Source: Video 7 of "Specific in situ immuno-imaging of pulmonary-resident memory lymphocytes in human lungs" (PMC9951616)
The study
The authors develop fibre-based optical endomicroscopy, combining fluorescence intensity and fluorescence lifetime imaging (KronoScan system, Panoptes fibre), to look for resident memory T and B cells in donated human lungs ventilated outside the body.

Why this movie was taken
It is a test with pre-labelled cells. Human lung digest cells were stained in suspension with FITC anti-CD69 (green) and PE-Dazzle anti-CD103 (red), two markers of tissue-resident memory T cells, then instilled into the alveolar space through the fibre. Four panels show the same field, left to right: green intensity, green lifetime, red intensity, red lifetime. Green is 498-565 nm, red 620-764 nm. Intensity bars run 10-100; lifetime bars run 0 (violet) to 5 (dark red), unit not printed, probably ns. Lung elastin is also autofluorescent in green. The printed counter runs from frame 50 to 87; the system records about 3 frames per second, but no elapsed time is printed. Scale bars 100 µm.

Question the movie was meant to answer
Can labelled cells be picked out inside the lung, in which channels, and how do their intensity and lifetime compare with their surroundings?

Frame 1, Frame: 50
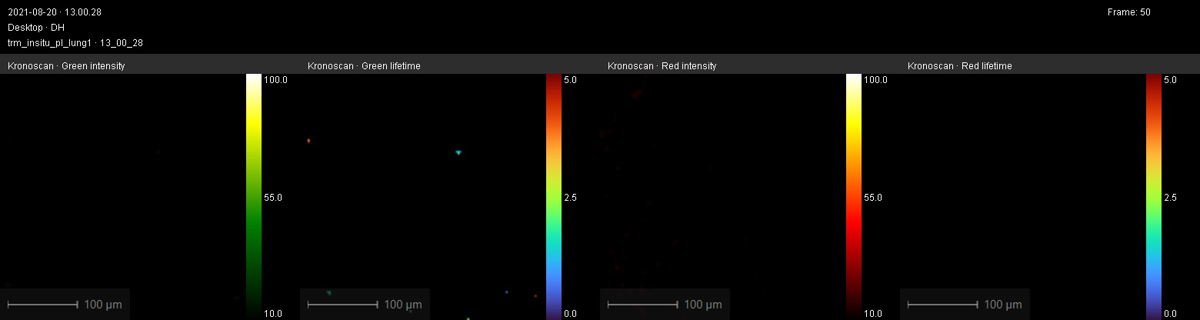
The system is a donated human lung, kept ventilated outside the body, with pre-stained lung digest cells instilled into its airspaces. Resident memory T cells normally stay in lung tissue partly because CD69 blocks S1PR1, the receptor that would guide them out, while CD103 pairs with β7 integrin to bind E-cadherin on epithelium. Neither marker is unique to these cells: other activated lymphocytes can carry CD69, tissue-resident NK cells of the human lung can carry both (PMC6710242), and a digest also contains macrophages, which are often autofluorescent. Around the instilled cells, elastin in the alveolar walls emits in the same band as FITC, so the test is whether labelled cells stand out by brightness, by fluorescence lifetime, or by both.

At this moment the fibre has no clear cell or wall in view. The elastin network is absent, so the tip probably faces airspace or fluid rather than touching an alveolar wall. One speck, roughly cell-sized, gives a lifetime near 1.5 in the FITC channel but almost no intensity; it could be a dim CD69-labelled cell, debris or noise. The other isolated points have scattered lifetimes, as expected from too few photons. The CD103 channel has only faint specks and no lifetime signal, so no double-labelled cell can be claimed yet.

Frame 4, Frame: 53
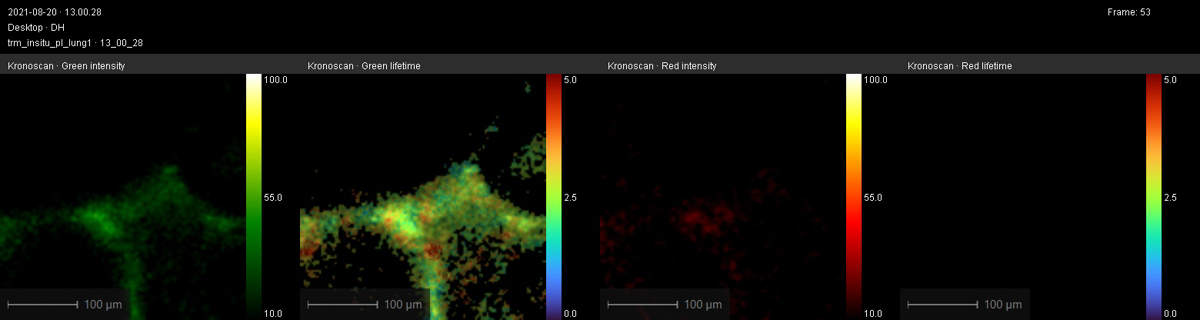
The alveolar tissue has come into contact with the fibre tip, either because a breath moved the lung or because the fibre was pushed forward. The first piece of wall enters at the edge of the field, and one frame later (about a third of a second) a branching junction of septa fills much of it, too fast for growth or cell migration. The septa are probably visible through their elastin, which strengthens alveolar walls and provides recoil. Dark airspace lies between them.

The walls give mixed lifetimes, mostly about 2.3 to 2.9. The brightest part of the junction spans tens of micrometres, too large for one lymphocyte, so it is probably dense elastin. A small, dim patch at roughly 3.5 to 4 could be another autofluorescent material or noise. The faint CD103-channel signal overlaps this junction without a measurable lifetime, so it is probably autofluorescence.

Correction: the earlier speck held its position as tissue entered, so it probably belongs to the fibre rather than a cell in the lung.

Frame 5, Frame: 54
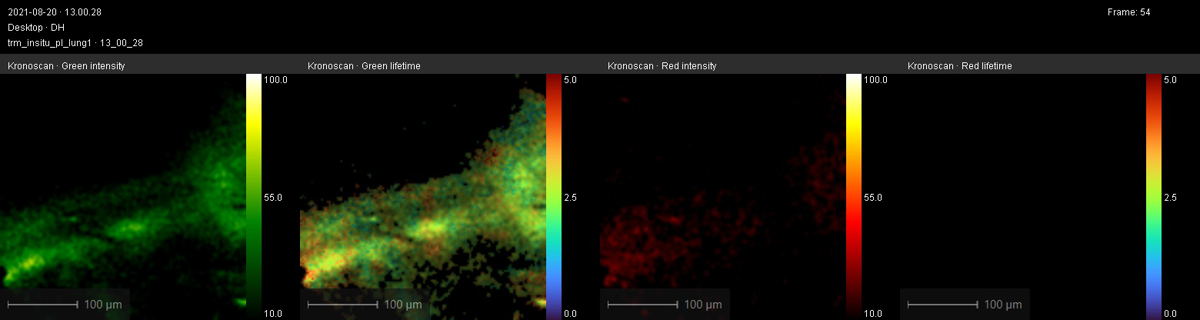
The lung wall is sliding past or pressing against the fibre tip. In one frame, the branching junction gives way to an oblique band of tissue, still bordered by dark airspace. This is probably ventilation or fibre movement. The band is close to 100 µm thick, far wider than a single alveolar septum, so it probably contains several septa pressed together or the wall of an alveolar duct or small vessel.

Its bright streaks run along the band for tens of micrometres, which fits elastin bundles better than lymphocytes, although motion could stretch them. Their lifetime is about 2.7 to 3, slightly longer than the rest of the wall at about 2.3 to 2.8. A small, roughly cell-sized spot at the field edge is too cut off to identify. The faint CD103-channel haze shifts with the tissue and still has no lifetime, supporting autofluorescence.

A weaker long-lifetime patch, now a little above 3, remains where the earlier one was although the wall moved, so part of it may come from the fibre; with so few photons, chance is also possible.

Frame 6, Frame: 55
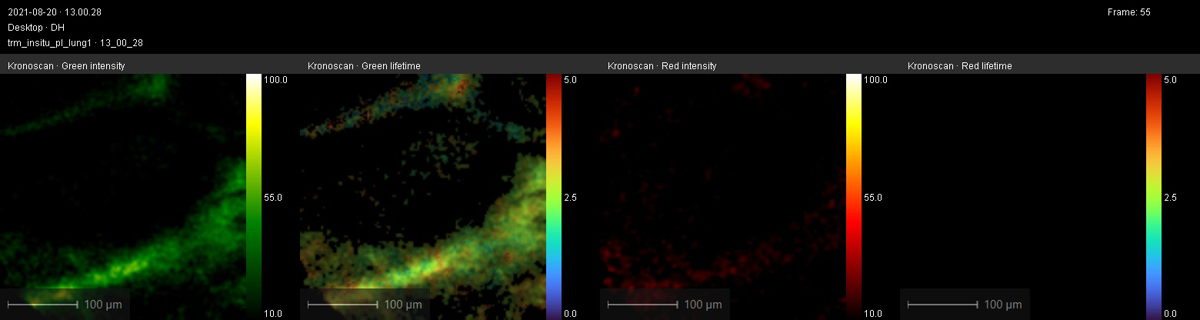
The lung has shifted again across the fibre tip, and it now shows what looks like one alveolus: the thick tissue band borders a rounded dark airspace, and a thinner wall has appeared on the far side. The gap is about 150 to 200 µm, close to the known width of a human alveolus, although an alveolar duct cut obliquely could look similar. A shift this large in about a third of a second again suggests ventilation or fibre movement.

The separate streaks have given way to one continuous strand well over 100 µm long, following the curve of the wall. That supports an elastin bundle over labelled cells, and its lifetime, about 2.4 to 2.7, is that of the wall around it. Sparse flecks in the airspace have scattered lifetimes, probably from out-of-focus tissue or noise. No CD69- or CD103-labelled cell stands out.

The long-lifetime patch has nearly faded, to just under 3, although the edge of the band still covers that place, so a fixed emission from the fibre is less likely than few photons or a small difference in the tissue.

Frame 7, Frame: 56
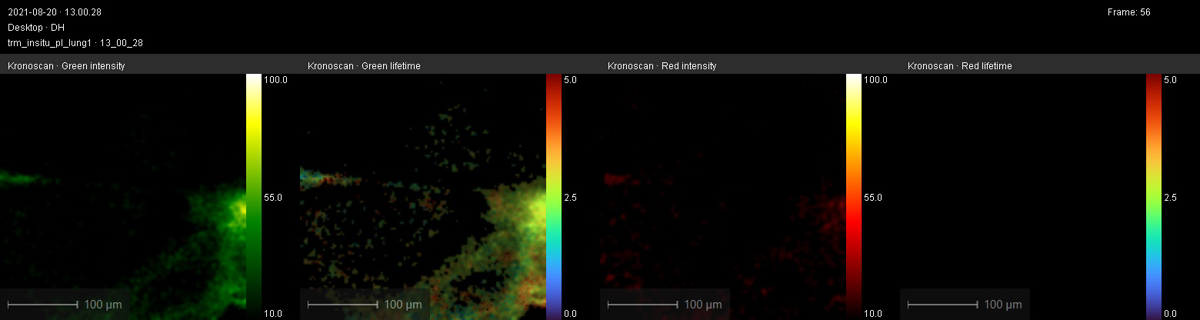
The lung wall has slipped again, and much of its tissue has left the fibre's focus. The long elastin strand and the far wall of the possible alveolus are gone, leaving a dimmer, branching wall around dark gaps. This is again too fast for tissue remodelling, so ventilation or fibre movement remains the likely cause. Wall and streak both begin abruptly at nearly the same level, suggesting the lung moved while the frame was being scanned; that makes the alveolar width estimated earlier less certain.

The brightest tissue, where the branches meet, is roughly 40 µm long and cut off by the field edge. It blends into the wall and keeps a lifetime near 3, so it is probably dense elastin, although an attached cell cannot be excluded. A thin streak, about 50 µm long, appears in both the FITC and CD103 channels, with mixed green lifetimes and no red lifetime. Motion-smeared autofluorescent tissue fits better than a double-labelled cell.

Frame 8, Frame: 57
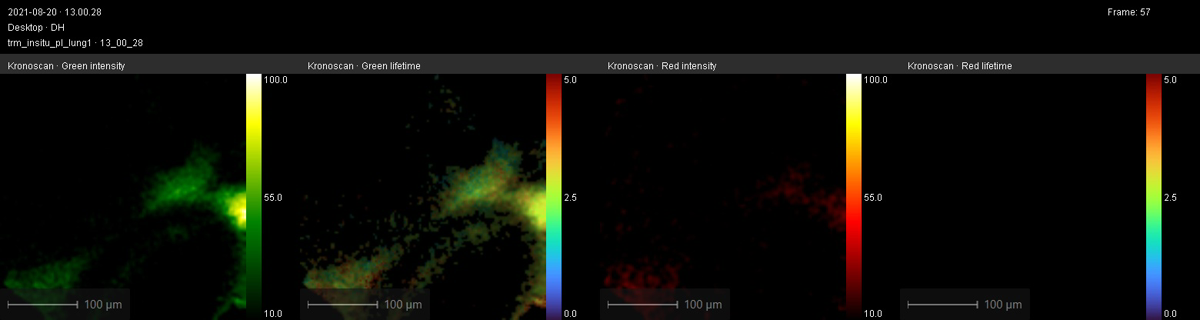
The lung has moved less this time: the bright junction stays at the field edge with its wall running down from it, while the tissue around it changes. A broad patch of wall, roughly 100 µm across, comes into view beside the junction, and the dark airspace beneath looks larger and rounder. Inflation could open an airspace this way, but a small tilt or focus change at the fibre tip is just as likely.

The junction is now brighter and keeps a fairly uniform lifetime of about 2.8, whereas the new patch is dimmer and mixed, about 2.4 to 2.9, with its tip shortest, near 2.2. That could mean denser elastin at the junction, different autofluorescent material in the patch, or simply more photons from the brighter tissue. A CD69-labelled cell at the junction remains possible, but it is cut off and blends into the wall.

The CD103-channel haze is strong beside the junction and in the wall on the opposite side of the field. At the junction it rises only about in proportion to the tissue's brightness, and it has no lifetime, so autofluorescence explains it and double labelling is not supported. The thin streak has vanished, consistent with motion smear.

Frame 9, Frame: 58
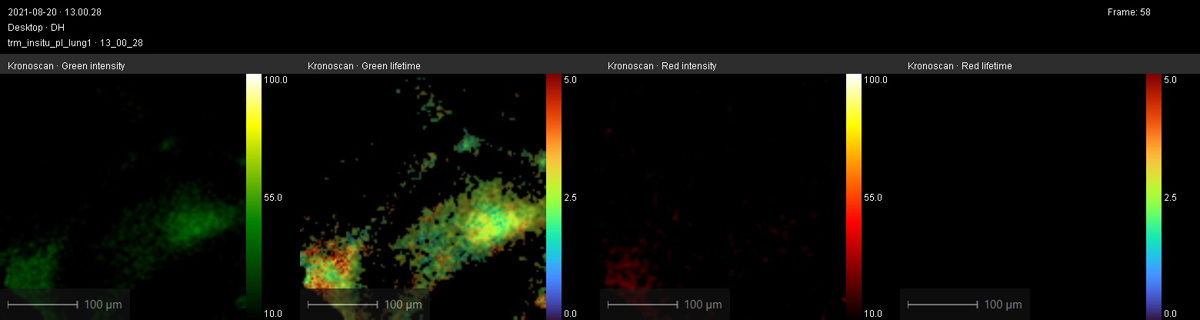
The lung has shifted again, and the bright junction is no longer at the field edge. A diffuse band of tissue about 200 µm long now lies there, and the wall running down beside the airspace has gone. Its core, nearly 80 µm across, could be the same junction moved inward and out of focus, or different tissue. It is much dimmer in the FITC channel and reads about 2.3 to 2.7, ordinary for the walls here, which fits elastin-rich wall better than a lymphocyte. The lifetime panel looks brighter only because its brightness is probably rescaled each frame.

The tissue on the opposite side reads longer, about 2.6 to 3.4 with some points higher, and carries the strongest CD103-channel haze. Tissue in this same part of the field also read long and hazy at frames 53 to 55, although different wall lay there, so a fibre or optical background probably contributes; a different autofluorescent mix, such as macrophage pigment or blood, is possible too. Still without a red lifetime, it does not establish CD103 labelling.

Above the band, a faint isolated patch about 30 µm wide reads near 2 and gives no CD103-channel signal. It might be a blurred CD69-labelled cell, but a macrophage or wall fragment fits equally well.

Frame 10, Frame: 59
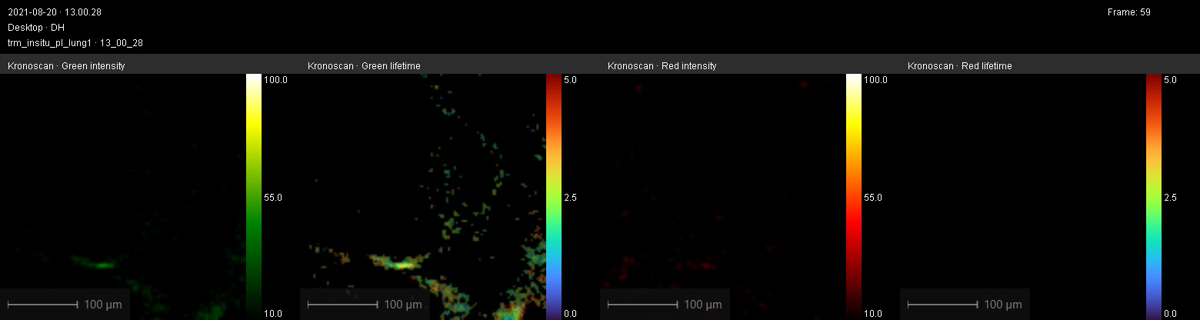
The lung has moved again, and most of the broad tissue band has left the fibre's focus within about a third of a second. Sparse, dim wall fragments now surround a mostly dark airspace, with lifetimes of about 2 to 3. The faint isolated patch is no longer recognisable, so it cannot be followed as a cell.

The brightest object is now a thin streak with a core roughly 25 µm long and 8 µm thick, fading into dimmer tissue on both sides. It could be a CD69-labelled lymphocyte stretched by motion during scanning, because its thickness is cell-like. A strand of elastin seen edge-on fits at least as well: its lifetime, about 2.3 to 2.9, matches earlier wall and does not set it apart.

Faint CD103-channel specks lie along the streak without a measurable lifetime, so double labelling remains unproven. The stronger haze disappeared with the long-lifetime tissue, so it needs tissue light; but because it favoured the same part of the field over different walls, the fibre or optics probably shape it as well.

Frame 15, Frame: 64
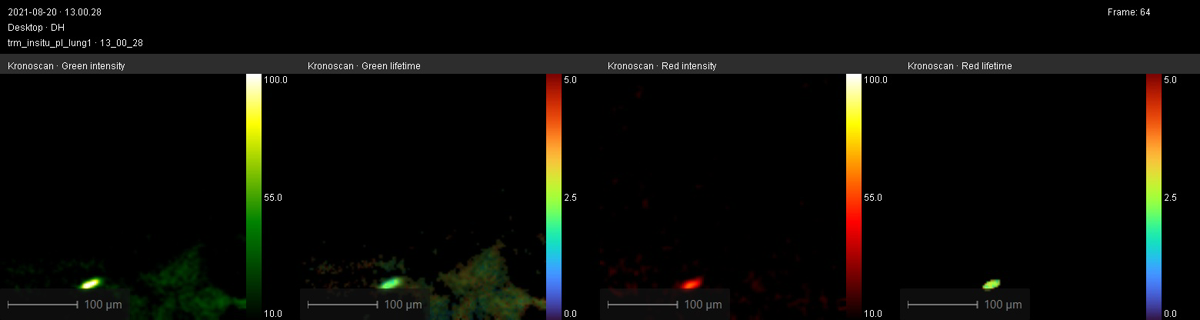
The lung lost contact with the fibre for about four frames, just over a second, then returned within a single frame, carrying the first convincing candidate for an instilled cell. Ventilation would explain this withdrawal and return, though fibre movement is not excluded.

The candidate lies beside dim alveolar wall and far outshines it in the FITC channel, reaching the top of the scale. Its FITC-channel lifetime is about 2.2, shorter than most of the wall at about 2.4 to 2.9. It also peaks in the CD103 channel and gives the first measurable red lifetime, about 2.4 to 2.8. A CD69- and CD103-labelled cell fits well. Simple FITC spillover is unlikely: in a companion recording of instilled CD69-labelled cells from the same day, FITC-bright cells show almost no CD103-channel peak. Lung tissue there, where it is bright enough to give a red lifetime, reads about 3.2 to 3.9, so ordinary wall autofluorescence fits less well too. An autofluorescent macrophage or a dead cell binding antibody nonspecifically could still emit in both channels.

At roughly 28 by 13 µm it exceeds a lymphocyte, probably through blur or motion, or because it is a clump or macrophage. It lies near the earlier streak's position, but the gap prevents linking them.

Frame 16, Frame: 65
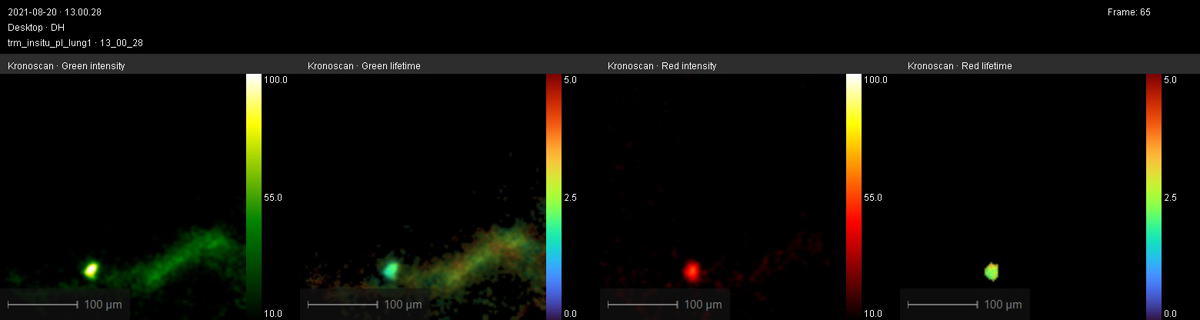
The candidate cell stays in view for a second frame and keeps its signature, so it is unlikely to be noise. It now looks compact and nearly round, roughly 20 µm across, so its earlier 28 µm length was probably motion smear. That is large for a lymphocyte. In the companion recording, CD69-labelled cells appear only about 8 to 15 µm wide, so the system's blur alone does not explain it; defocus, a small clump or a macrophage remains possible, since human alveolar macrophages average about 18 µm (PMC1459188).

The cell has shifted about 20 µm in about a third of a second, far beyond T-cell crawling (about 3 to 7 µm per minute in human lung tumour slices, PMC4600956). The neighbouring wall changes too much to match point for point but also appears to shift the same way, so lung or fibre movement probably carried both; attachment to the wall is unproven.

The wall has sharpened into an arched band, probably elastin-rich, with lifetimes mostly about 2.4 to 2.8. Against it, the cell stays brighter and shorter-lived in the FITC channel, near 2. In the CD103 channel, the wall gives only faint specks, while the cell alone keeps a measurable lifetime, about 2.3 to 2.9. This strengthens the case for double labelling, without excluding autofluorescence or nonspecific antibody binding.

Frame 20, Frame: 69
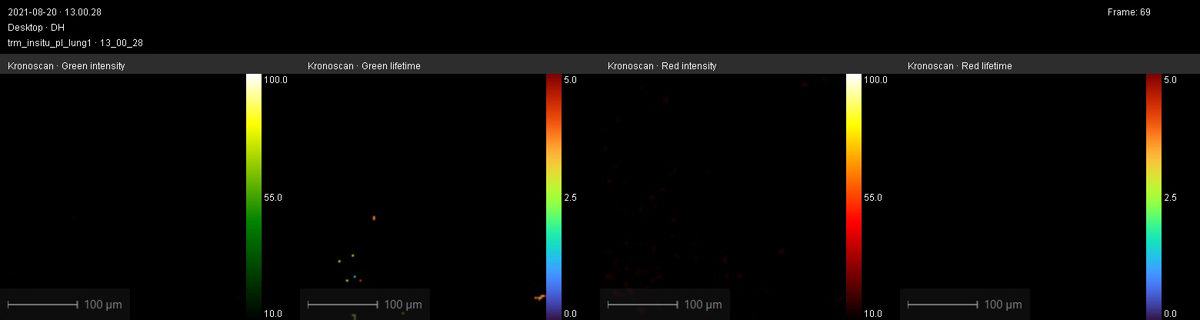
The alveolar wall and the candidate cell stay at the fibre tip for about a second, then both vanish within one frame, leaving scattered specks and a faint patch at the field edge. Simultaneous loss points to the lung losing contact or focus, not to bleaching or cell death. Contact began at frames 53 and 64, about 3.7 seconds apart, so ventilation is plausible, but two contacts do not prove a rhythm.

Before that, the cell and the far end of the wall drift sideways together, by about 20 to 30 µm, and both reverse by about 10 µm at frame 68. They do not move as one rigid piece: the cell also sinks by about 20 µm while the middle of the wall rises by nearly as much, and the wall tilts with the cell staying at its near end. The cell could therefore be resting on or stuck to the end of the wall, with CD103 binding to epithelial E-cadherin possible but untested, or simply be pressed between tissue and fibre.

The arched wall straightens, and a strand with a lifetime of about 2.6 to 3 sharpens within it, fitting elastin. The cell's FITC-channel lifetime stays at 1.9 to 2.1, clearly separating it from the wall. Its CD103-channel lifetime varies from about 2.1 to 2.5, so the two channels overlap and lifetime alone does not separate the dyes.

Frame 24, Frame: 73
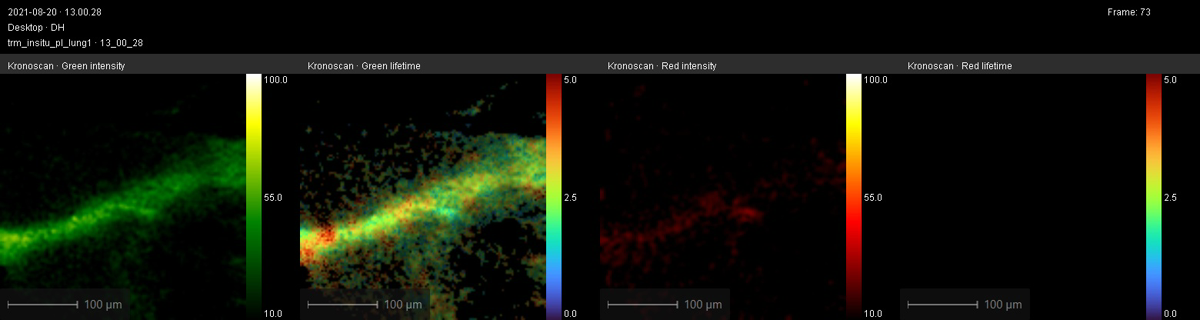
The lung has returned to the fibre after another gap of about a second. Tissue creeps in at the field edge over three frames, then an oblique wall spans the field within one more frame; the faint edge patch at frame 69 was probably the start of this approach, because it grew steadily afterwards. Near-full contact at frames 53, 64 and now 73 gives intervals of about 3.7 and 3 seconds, strengthening the case for ventilation, although a hand-held fibre could also move this way.

A bright strand runs along the wall for over 200 µm with a lifetime mostly about 2.5 to 3.1, fitting elastin. At the strand's lower border, a spot roughly 30 by 10 µm reads near 2 and coincides with the brightest CD103-channel signal. Relative to its FITC brightness, that signal is about twice the strand's and approaches the earlier candidate cell's. This resembles that cell, perhaps blurred or partly hidden by wall. However, it is no brighter than the strand in the FITC channel and has no measurable red lifetime, so neither its identity nor double labelling is established. Here lifetime and the ratio between channels pick out what FITC intensity would miss.

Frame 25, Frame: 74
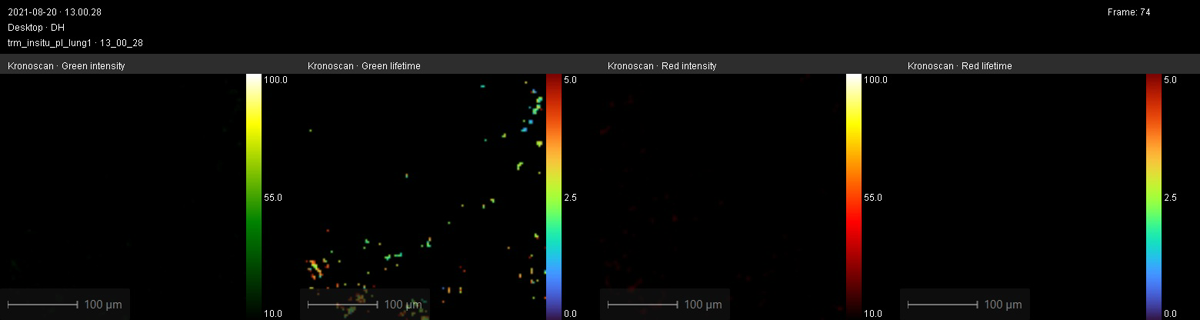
The lung has pulled away from the fibre again, or slipped out of its focus, after only a single frame of near-full contact. The oblique wall, its elastin-like strand and the short-lifetime spot all vanish together within about a third of a second, so loss of contact explains this better than bleaching or cell death. Loose specks remain in the FITC-channel lifetime panel with almost no intensity behind them. Some line up obliquely, roughly parallel to the lost wall, and may be light from tissue just out of focus, but their scattered values, about 1.5 to 4.5, carry too few photons to identify anything.

This contact was much shorter than the earlier ones, which lasted roughly one and a half to two seconds. Ventilation could still drive the repeated returns, but the uneven durations suggest that the fibre's position or pressure also varies. Unlike the candidate at frames 64 to 68, the spot at frame 73 was not held long enough to confirm it as a cell, and CD103 labelling remains unproven.

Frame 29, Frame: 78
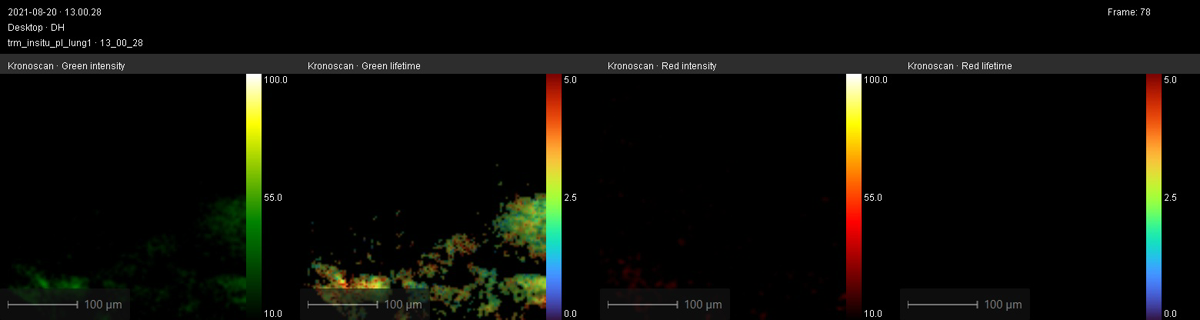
The lung stays mostly out of the fibre's reach for about a second, with a slight gain in specks at frame 77, then tissue fills the lower part of the field within one frame. This return comes only about 1.7 seconds after frame 73, compared with earlier intervals of 3.7 and 3 seconds, so contact is not following a steady breathing rhythm. Fibre movement or uneven pressure probably adds to ventilation.

The returning wall is dim and branched, with dark gaps. A streak about 80 µm long reads roughly 2.9 to 3.6, but it lies in the part of the field where other walls have also read long, so fibre background probably lengthens the value and dense elastin explains the rest. A broad patch about 70 µm across, cut off at the edge, reads about 2.2 to 2.7, within the range of ordinary wall, and has no CD103-channel signal. Its size and dimness suggest blurred wall rather than a labelled lymphocyte.

Faint CD103-channel specks near the streak persisted without tissue, which also points to the fibre. No double-labelled cell is evident.

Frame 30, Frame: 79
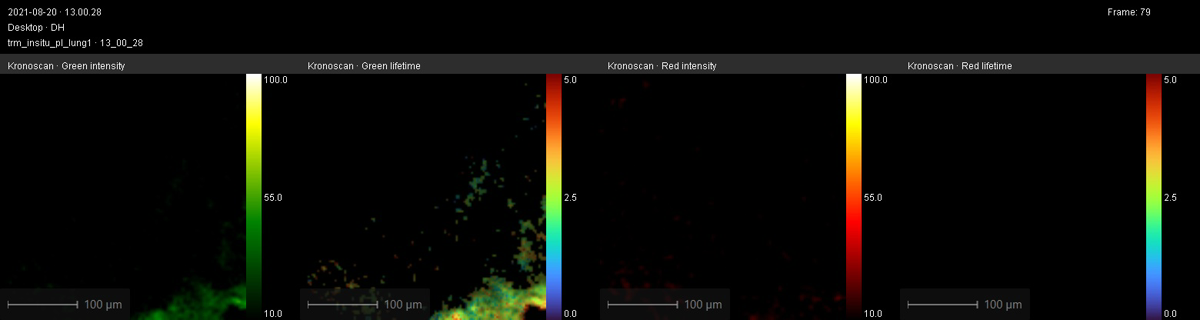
The lung has slid across the fibre tip rather than leaving it. In about a third of a second, the dim branched wall gives way to one brighter band of tissue at the field's lower edge. Ventilation or fibre movement remains the likely cause. The band spans roughly 150 µm, far more than a lymphocyte, and reads mostly about 2.3 to 2.8, so elastin-rich wall fits best. It could be part of the earlier wall moved into better focus, but it cannot be matched to it.

The broad dim patch is gone. Scattered specks nearby read a little above 2, but they are too dim to identify as labelled cells. New CD103-channel specks accompany the band without a measurable lifetime, again favouring autofluorescence over labelled cells.

A few specks at about 3 to 4 remain where the previous streak was, supporting a fibre contribution to its long lifetime.

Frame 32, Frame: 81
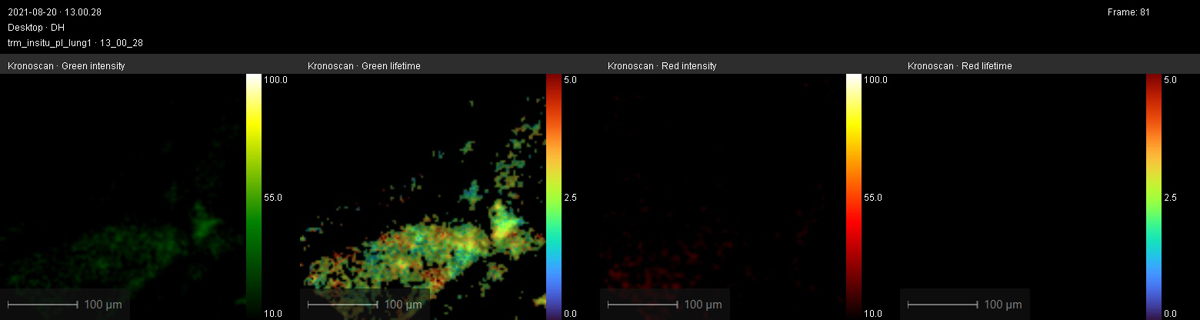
The lung stays in contact with the fibre but keeps sliding across it. The bright band first gives way to a thin oblique wall and a fragment at the field edge; then, in a single frame, a broad sheet of tissue arrives. Jumps this large in a third of a second again suggest ventilation or fibre movement. The sheet, about 250 by 100 µm, is dim, with lifetimes mixed from about 2.1 to 3.2, so it is probably alveolar wall seen face-on or slightly out of focus.

The brightest spot, about 35 by 50 µm, lies where the sheet meets a fainter wall. It reads about 2.2 to 2.6, only a little longer than the earlier candidate cell, so its lifetime does not exclude label; its size, modest brightness and near-absence from the CD103 channel make an elastin-rich septal junction the better fit. A dimmer patch nearby, about 30 to 40 µm, reads close to 2, but it was absent one frame earlier, has no CD103-channel signal and is too faint to call a CD69-labelled cell. CD103-channel specks increase across the sheet without a measurable lifetime, favouring tissue autofluorescence over some fibre background.

